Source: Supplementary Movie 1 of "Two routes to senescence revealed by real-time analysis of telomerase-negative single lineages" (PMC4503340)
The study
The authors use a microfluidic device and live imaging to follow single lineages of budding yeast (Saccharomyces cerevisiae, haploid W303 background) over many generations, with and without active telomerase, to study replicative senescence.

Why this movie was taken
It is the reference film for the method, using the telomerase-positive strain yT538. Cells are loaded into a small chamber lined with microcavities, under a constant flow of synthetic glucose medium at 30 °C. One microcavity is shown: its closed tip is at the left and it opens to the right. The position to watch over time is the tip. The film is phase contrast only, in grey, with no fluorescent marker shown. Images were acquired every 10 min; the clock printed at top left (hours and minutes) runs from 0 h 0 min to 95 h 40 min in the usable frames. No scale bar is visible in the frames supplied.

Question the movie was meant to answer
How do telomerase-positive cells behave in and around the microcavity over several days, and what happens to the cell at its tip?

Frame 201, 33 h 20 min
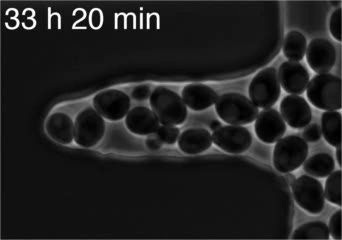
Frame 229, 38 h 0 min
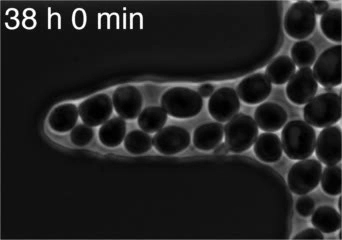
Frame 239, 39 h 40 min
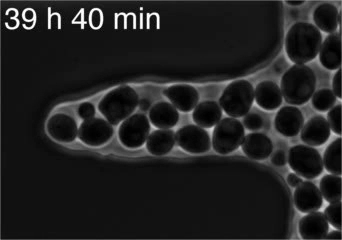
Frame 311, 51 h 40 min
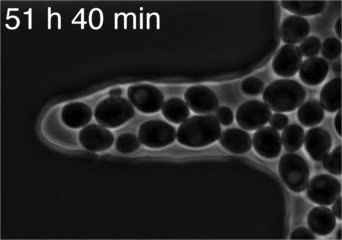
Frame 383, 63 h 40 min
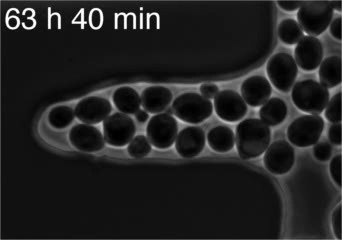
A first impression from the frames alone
Some tip takeovers follow too quickly for a strict daughter-of-daughter chain. The notes place successive wall-side buds at 45 h 20 min, 46 h 30 min and 48 h, intervals of 70 and 90 min, and later at about 91 h 20 min and 92 h 20 min. Established knowledge: a new daughter must finish growing as a bud, separate and usually pass a prolonged G1 before her own bud appears, so bud-to-granddaughter-bud intervals should normally exceed one mother cycle. Inference: some winners are probably second daughters of the same mother, or daughters of a neighbour, that pass the first daughter, as inferred at 88 h. Generations counted as one per takeover would then overestimate the divisions in the tip line.

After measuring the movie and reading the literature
Fast tip takeovers are ordinary yeast budding
When the yeast cell at the closed end of the chamber is quickly replaced, the newcomer is sometimes the newborn's own bud and sometimes a second bud of the same mother; both fit normal budding times, and the paper counts divisions in a way that allows for both.

The cell at the closed tip is regularly displaced by a new bud. The first reader saw buds 60-90 min apart and argued that this is too quick for each winner to be the previous newborn's daughter, so that one generation per takeover would overestimate divisions.

The necessary test, a septin or other neck marker in this film, cannot be run: the movie is phase contrast only. Parentage below is inferred from contacts and growth.

The timings are right: buds at frames 273/274, 279/280 and 289, later 549 and 555. Of four rapid buddings traced, two fit a strict daughter chain and two fit a second daughter.

At 45-48 h, bud B grows on the large cell M without a break to about 720 px. The next bud, C, stays joined to B in 10 of 11 frames (24-41 grey levels) while the control pair B-N reads 58-117 in 6 of 7. Frames 289 and 283 are the exceptions, and another unrelated pair, M-N, read as low as 34 in a check, so the number helps only beside a control. D then appears on C's free side; this rests on position.

So B seems to have budded 60-70 min after emerging. Five septin-marked newborns in Movies 2 and 3 took 80-100 min; none was as fast. The published wild-type range, mean 81 and whiskers 40-120 min, does include it, and the daughter delay in glucose at equal size is about 8 min. Why B was early is untested.

At 92 h 20 the reader is right: W joins Y (31-54) and not Z (104-130) in 4 of 4 focused frames, 60 min after Z, which is still joined to Y. At 88 h the reader is probably right: R appears on Q in the pictures while P buds elsewhere, but the measurement cannot separate Q from P. In Movie 3 one septin-marked cell re-budded after about 60 min and that second daughter took the tip.

The feared overcount does not follow for sisters: two successive daughters mean two divisions of the mother. In one 30-h stretch I counted about 13 takeovers by eye where about 22 cycles would be expected, an undercount.

The paper does not count takeovers. It follows either cell after each division, assigns mothers by Cdc10-mCherry, rebuilds lineages backwards and plots mother residency, mean 0.8. Individual overtakings are not described but are implied. The finding is ordinary.

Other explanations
A. All rapid winners are second or neighbours' daughters (first reader): fits 2 of 4 (W, R), contradicted by C on B; as a general account about 5%. B. C is M's second daughter: M-C 46-78 in the narrow corridor against B-C 24-33 in 280-285, and B lies between them; about 5%. C. Defocus or a hidden bud shifts onsets: can move each by about 10 min (B faint in 273), so 60-70 could be up to about 80 min, which would bring it level with Movies 2 and 3; about 20% that the true interval is 80 min, parentage unaffected. D. R is P's bud: not excluded by measurement; about 15%, disfavoured because P is budding at her other end in 526-528. E. Takeovers overcount divisions: logic fails for sisters, since two successive daughters of Y mean Y divided twice. By eye, 13 plus or minus 2 takeovers in frames 240-419 (30 h) against about 22 cycles expected at 81 min: undercount in this one stretch, expected number calculated, not counted. A non-sister cousin could still upset a count; none seen among the 4 events.

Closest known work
PMC4503340 (source; opened): same device, strain and film, with residency and cycle distributions; what remains is only the event-by-event description of overtaking. PMC2756959 (opened by passages): daughters' extra G1 delay in glucose at equal birth size 8 plus or minus 1 min, T1 longer in small daughters; no tip competition. PMC10371227 (abstract only): label-free bud assignment by necks. Searches gave nothing closer.

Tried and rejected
Automatic areas fail for vacuolated or touching cells (M, B in 286 and 289, D in 297-298) and are not used. Joined-pair test fails for R (Q and P equal), for out-of-focus D and W at first appearance, for B-N in 283, and gives low M-N values; it is used only as a contrast beside a control. Takeovers over the whole film not counted. The small bud at 294-295 between C and D not assigned. Movie 4 pedigree unresolved.

